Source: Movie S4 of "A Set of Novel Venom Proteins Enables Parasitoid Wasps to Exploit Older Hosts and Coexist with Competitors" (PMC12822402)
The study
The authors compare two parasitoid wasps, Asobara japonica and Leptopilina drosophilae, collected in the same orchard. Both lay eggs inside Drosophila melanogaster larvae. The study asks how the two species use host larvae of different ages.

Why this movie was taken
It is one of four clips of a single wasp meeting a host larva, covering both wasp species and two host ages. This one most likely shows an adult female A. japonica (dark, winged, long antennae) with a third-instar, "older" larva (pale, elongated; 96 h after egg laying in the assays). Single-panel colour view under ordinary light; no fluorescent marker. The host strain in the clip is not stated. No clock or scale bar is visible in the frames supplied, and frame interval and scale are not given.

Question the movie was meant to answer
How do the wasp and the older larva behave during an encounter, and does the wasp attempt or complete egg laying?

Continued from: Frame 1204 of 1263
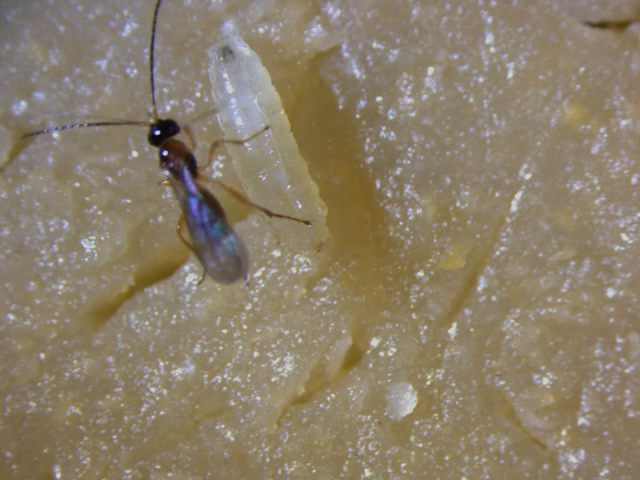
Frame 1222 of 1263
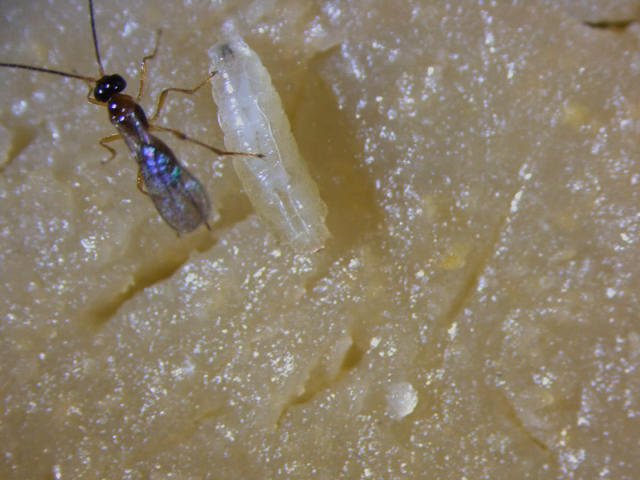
The wasp continues to walk away from her host and slows at the end. Her near foreleg lands on the food ahead rather than on the larva's front segments, so the reach I described last time did not become renewed contact. The hind leg then swings from the tail to the mid-trunk, landing beside the middle foot, which lifts in turn and lands at the edge of the front segments. This repeats the back-to-front stepping wave. Placing the hind foot beside the middle foot probably lets her reuse a proven foothold. A dark spike at her rear now projects distinctly past the wings and travels with her body, favouring a retracted ovipositor in its sheath over a folded wing edge.

The larva again stays straight as her feet shift, fitting continuing paralysis. The mid-trunk flank where the shaft had ended is bare until her hind leg comes to lie across it, and no bleeding or dark wound is visible there; a puncture could be too fine to resolve, and too recent to have darkened with melanin.

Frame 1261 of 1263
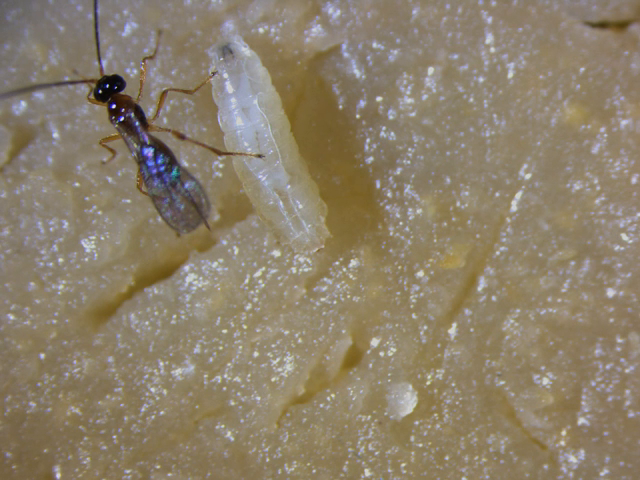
The wasp pauses with two feet still on her host, so the departure I described has stalled and is not complete by the end of the clip. Her middle foot stays at the edge of the front segments and her hind foot on the mid-trunk, while her head, thorax and extended abdomen hold still. Only the antenna on the side away from the larva moves, sweeping slowly backward until its outer part blurs, probably as it lifts or dips. She is therefore more likely sampling the surroundings than the host, and she shows no sign of a second sting.

The larva remains straight, with mouthparts and spiracles in place and no crawl, bend or roll. Steady feet make a weaker touch test than her steps did, but recovery is still absent. The encounter thus runs from vigorous defence to sustained immobility during a probable sting, which fits venom paralysis; whether she laid an egg remains unproven.

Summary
A parasitoid female must pierce a living host, subdue it and place an egg in its body cavity, while the larva uses sensory neurons and body-wall muscles to break away. No clock is visible, so times are frame numbers.

The wasp starts beside the larva's head (frame 1), turns toward it, and the larva crawls beneath her (by 136). She bends her abdomen down and backs off its flank, and a fine straight line links her to it from about 187. Around 223 the larva bends sharply into a C around her head, probably because she pierces it with an ovipositor directed forward under her body. It then rears and stretches (244–259) without rolling, while she braces and pivots with it. From 301 to 403 the bend opens and resistance fades. From 403 to 1150 the larva lies nearly straight and still, with only weak, slow movements, which fits venom paralysis. The line leaves the flank between 1150 and 1153, and her abdomen swings back behind her straight afterwards. She walks along the unresponsive host and pauses with two feet on it (1261).

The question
The movie answers this largely. It shows the behaviour clearly: the larva crawls, fights with a C-bend and wrenching (223–259), then becomes immobile and stays so after release (403–1261). The wasp holds on throughout, then walks off without a second sting.

It strongly supports a sustained insertion. A fine shaft runs from beneath her to the flank (187–244, 256–1147). From 592 its sheath stops short while the shaft ends at a notch in the mid-trunk flank, which smooths when the shaft leaves. The authors' caption for the *A. japonica* and older-larva clip, which this one matches by wasp and larval size, calls it a successful oviposition. No egg can be seen in the frames, so egg transfer rests on their judgement. One encounter cannot show how typical this is of older larvae.

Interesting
1. Forceful resistance ends soon after 259 and the bend relaxes by 403, yet slow tail shortening runs from about 830 to 1080. Venom may block coordinated crawling before it abolishes muscle tension. Loss of movement is clear; venom as its cause is likely, but exhaustion or bracing remains possible. *A. japonica* venom alone can cause permanent paralysis or death in its hosts (PMC7828074), and oviduct factors introduced with the egg neutralise it (PMC4965004), so recovery after the clip would be informative. Compare venom injection with a sham puncture, recording motor neuron and muscle activity and touch responses.

2. The larva bends strongly toward the wasp but never completes a roll, although its mid-trunk is attacked. In attacks by another wasp, rolling was the first response in only about a fifth of cases, and was likelier for mid-body attacks (PMC3808285). Her grip and inserted ovipositor may tether it, or early venom may limit rolling. The missing roll is fairly certain; the reason is a guess. In the authors' *L. drosophilae* clip, by their caption, rolling by an older larva impedes egg laying, so size alone is a poor explanation. Film from the side, and compare wasp stings with needle pricks that leave the larva free, in normal larvae and larvae with silenced class IV neurons.

3. The insertion lasts long after the host is quiet (403–1150), with the exposed shaft at a steady length from 592. She may be adding venom, assessing the host or moving an egg slowly. Long contact is clear; its purpose is unknown. Interrupt stings at set times, then dissect for eggs and measure venom.

